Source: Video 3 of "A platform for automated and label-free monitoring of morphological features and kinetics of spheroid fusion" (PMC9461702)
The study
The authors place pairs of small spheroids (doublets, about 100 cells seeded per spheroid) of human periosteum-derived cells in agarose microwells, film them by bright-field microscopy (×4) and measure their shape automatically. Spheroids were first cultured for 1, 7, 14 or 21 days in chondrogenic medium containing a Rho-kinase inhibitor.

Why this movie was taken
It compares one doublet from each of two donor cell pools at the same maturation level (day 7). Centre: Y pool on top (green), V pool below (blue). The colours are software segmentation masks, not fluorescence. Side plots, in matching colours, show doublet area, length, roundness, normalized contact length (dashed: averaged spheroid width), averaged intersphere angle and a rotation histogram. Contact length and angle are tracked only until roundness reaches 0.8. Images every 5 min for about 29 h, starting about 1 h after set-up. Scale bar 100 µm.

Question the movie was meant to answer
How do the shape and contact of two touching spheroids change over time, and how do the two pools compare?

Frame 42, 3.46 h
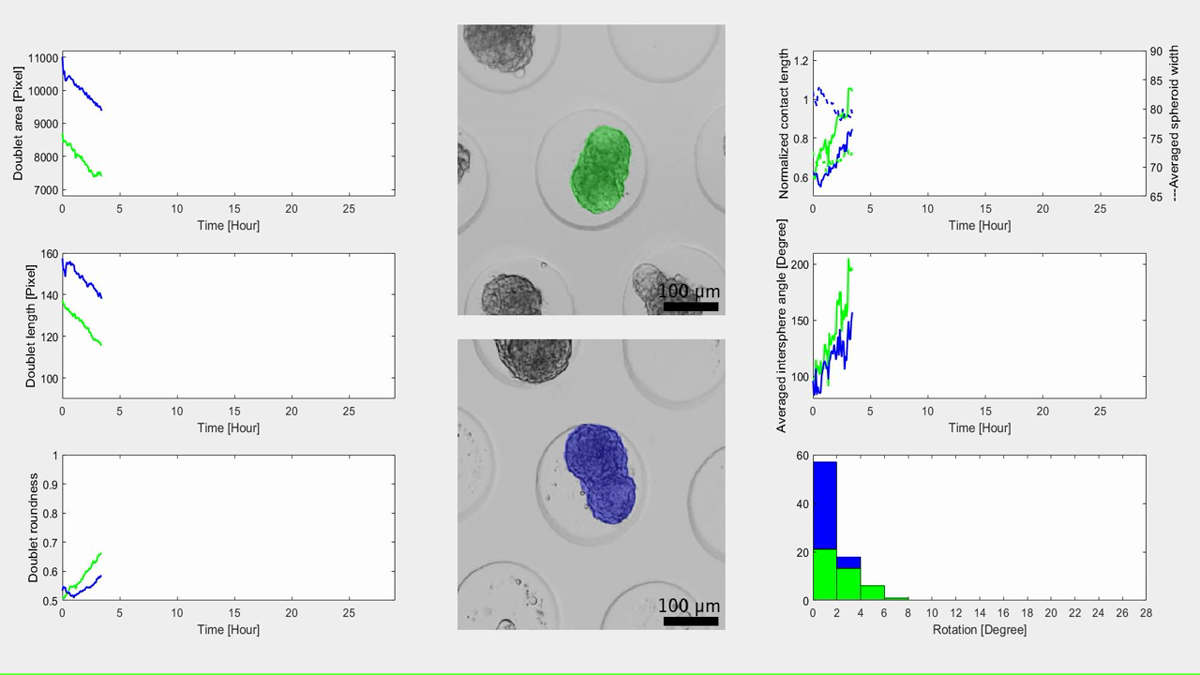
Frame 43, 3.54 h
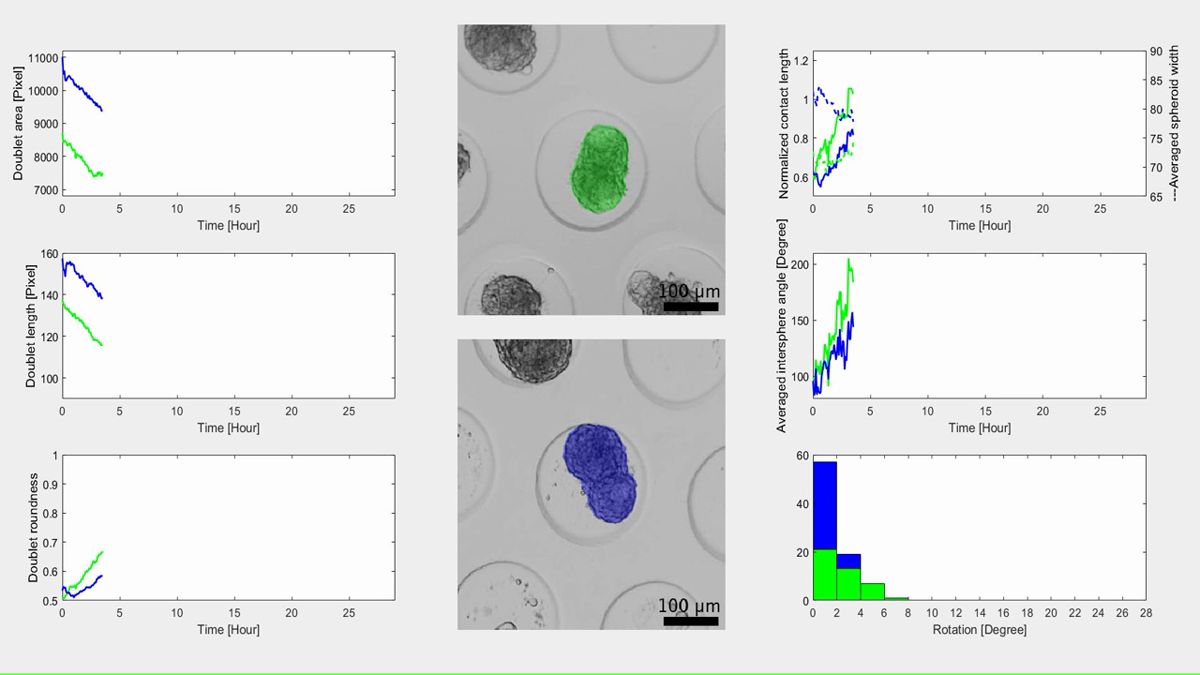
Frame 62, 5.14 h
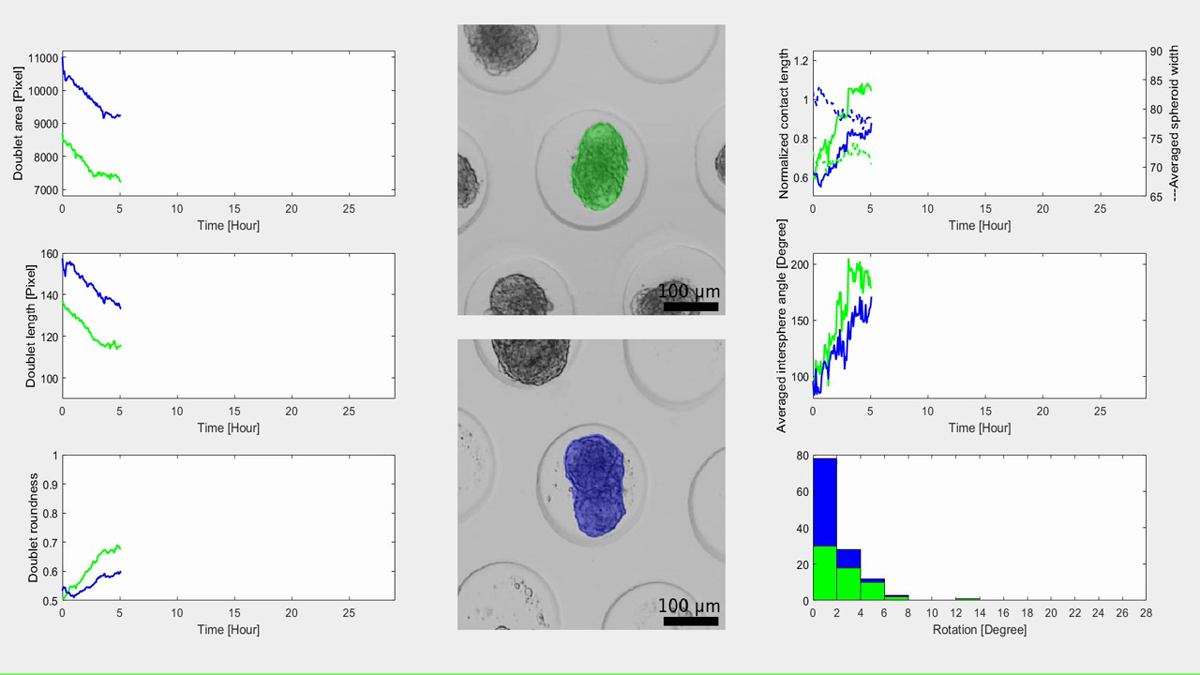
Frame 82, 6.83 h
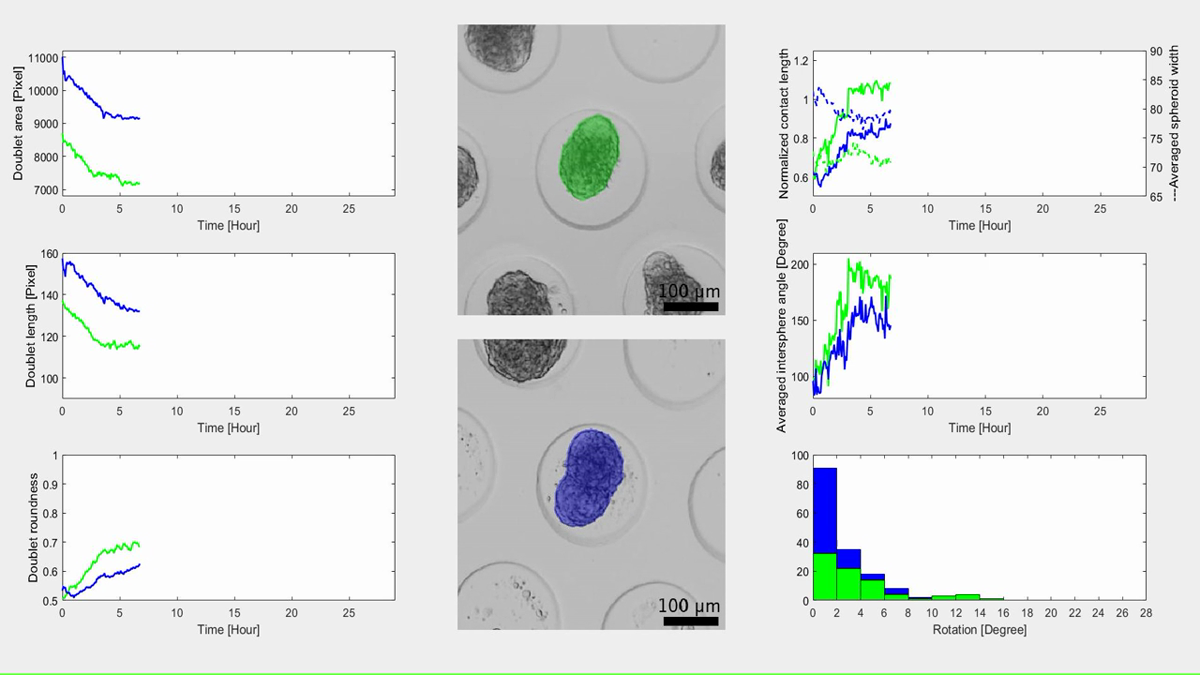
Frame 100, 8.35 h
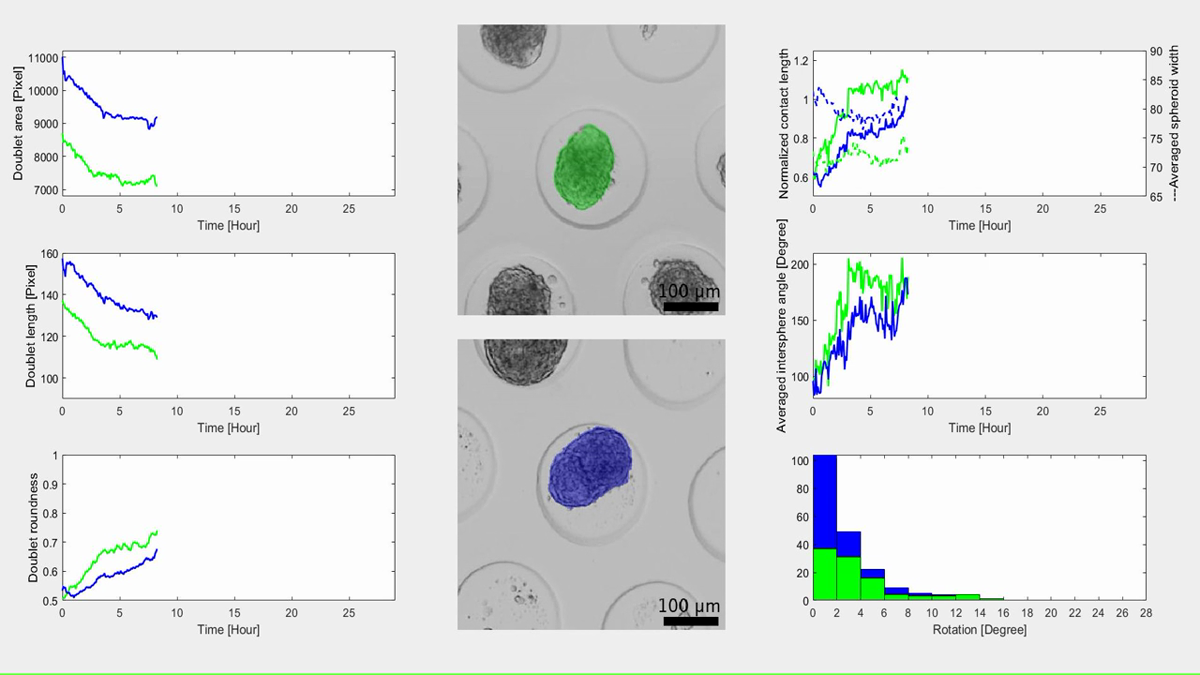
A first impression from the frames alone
The two doublets slow and resume at nearly the same clock time although they are at different stages of fusion. Seen: Projected area falls steeply in both until about 4-5 h and then nearly levels off. Y's roundness creeps from about 0.66 to 0.69 between about 3.5 and 7.5 h. V slows between about 5 and 7 h (roundness about 0.60 to 0.62). Both speed up again at about 7.4-8.3 h. Y's notch is nearly closed in this interval, while V still has a waist. My earlier explanation, that driving tension drops when the cleft closes, would make the pause depend on shape, so V should not pause with its waist open. Inference: A shared change in time may alter contractility or friction in both tissues. Possibilities are recovery from Rho-kinase inhibition, a response to handling, temperature or medium, or a cell-state change. The drug conditions during imaging are not stated here. With two pairs, coincidence is possible.

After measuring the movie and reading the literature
Two fusing pairs' shared pause is probably coincidence
In one movie, two of two pairs of fusing cell balls round up more slowly from about 3.5 to 7 hours, but the published averages for both of their groups keep rising through that window, so a pause shared by most pairs is unlikely, although single pairs outside the movies could not be checked.

The decisive test, lining up every day-7 doublet by clock time and by shape, could not be run: the paper gives averages only. "Not real" here means that a pause common to most pairs is contradicted, not that these two traces are wrong.

The slowing is present in 2 of 2 doublets. Digitised roundness and masks agree once a 1.086-fold display distortion is removed. The Y pair falls from 0.052 to about 0.006 roundness units per hour between 3.5 and 7.4 h, then returns to 0.030. The V pair falls from 0.029 to 0.0085 (3.5-5 h), then 0.0175 and 0.036. Fitted breaks are 3.4 and 7.0 h for Y, 3.4 and 6.6 h for V, with wide intervals. V therefore slows earlier than stated, and only partly.

Some evidence favours a shared cause. Background brightness in both panels steps down in the same frames (1.43 and 3.54 h) and turns down near 8.5 h, so the wells probably shared one run. Rates correlate at 0.72 over 1-10 h, and no circular shift reaches this. V-D21, in another movie, slows at 4.0 h beside its own step at 4.13 h. Thus 3 of 3 doublets with a step at 3.5-4.1 h slow next to it. But the same three speed up after their earlier steps, and V-D1 slows at 4.2 h with no step.

The averages speak against a general pause, in 2 of 2 day-7 conditions. By eye from Fig 6, Y-D7 climbs about 0.035/h in exactly the window when this Y pair rests, and V-D7 about 0.026/h without a kink. Averaging does not hide every shared event: near 4.2 h the day-21 averages show an area jump and rotation spikes, possibly measurement disturbances. It could hide an effect on a minority.

Recovery from the drug is unlikely: pairs were resuspended in inhibitor-containing medium.

The simplest reading is that pairs fuse irregularly, with slow stretches at various times (Y at 11 h, V at 10 h, V-D21 at 8-12 h), one of which coincided in two selected examples; over 1-16 h their rate correlation is -0.01. Tumbling in projection may contribute. These causes are inferred.

Early area loss with levelling is already in Fig 5. The nearest other paper opened, PMC7387529, describes slow elongated intermediates in matrix-rich spheroids, without synchrony. What is left is one unexplained coincidence, and a practical warning about run-wide imaging steps and a stretched display.

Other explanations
1. Shared run-wide disturbance acting on tissue (temperature, humidity, handling, medium), about 15-20%, mostly as an effect on a minority of doublets. For: background in both panels drops together at 1.43 h (frame 18) and 3.54 h (frame 43), rises, then turns down near 8.5 h, suggesting one run (inferred); 3 of 3 doublets slow at a step at 3.5-4.1 h; mean Y-D7 rotation has a single high point near 3.5 h. Against: D7 mean roundness does not pause; the 1.43 h step of similar size is followed by faster rounding. The steps are 3-5 grey levels of about 180, which condensation or lamp change could give (inferred).

2. Recovery from Rho-kinase inhibition, under 3%. Doublets were resuspended in the chondrogenic medium, which contains 20 uM Y27632, and the authors treat inhibitor as present during fusion.

3. Measurement artefact, about 5%. Against: plots and corrected masks agree, and no obvious step in area is seen at frame 43 (by eye; not tested numerically). For: the authors' segmentation uses fixed gradient thresholds, and the day-21 area jump shows that shared artefacts reach the averages. I did not re-segment raw outlines independently of their masks.

4. Shape-dependent slowing when the cleft closes, about 5% for both. Possible for Y, whose intersphere angle reaches about 190-200 deg near 3.5 h (plot). V slows at roundness 0.58 with a waist, so it does not explain V.

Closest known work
PMC9461702 (source, opened): same doublets and conditions; reports the area plateau, smooth mean rounding and scattered time constants; no pause described.
PMC7387529, Cell spheroid fusion: beyond liquid drops model (opened, passages only), the nearest other paper: fusion departs from the liquid-drop model, and matrix-rich spheroids pass through elongated intermediates with slow late remodelling. Same: a slow elongated stage. Differs: other cells, no pause-and-resume and no clock-time alignment in the passages read.
PMC8596109, PMC5929561: seen in search only, not used.
Left as new: only the unexplained alignment of one slow phase in two doublets. Five searches returned no report of synchronous pauses in separate doublets, which is a limited search.

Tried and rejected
Uncorrected mask roundness: false flat and jump phases because the display is stretched; corrected by a fitted 1.086 factor. Exponential-fit residuals: autocorrelation about 0.97, so used only to list slow stretches. Digitising Fig 6: figure files not on disk, so slopes were read by eye. Focus changes are uncorrelated between panels (r -0.07), while background changes correlate (r 0.40). Neighbouring spheroids are cropped and were not used as replicates.

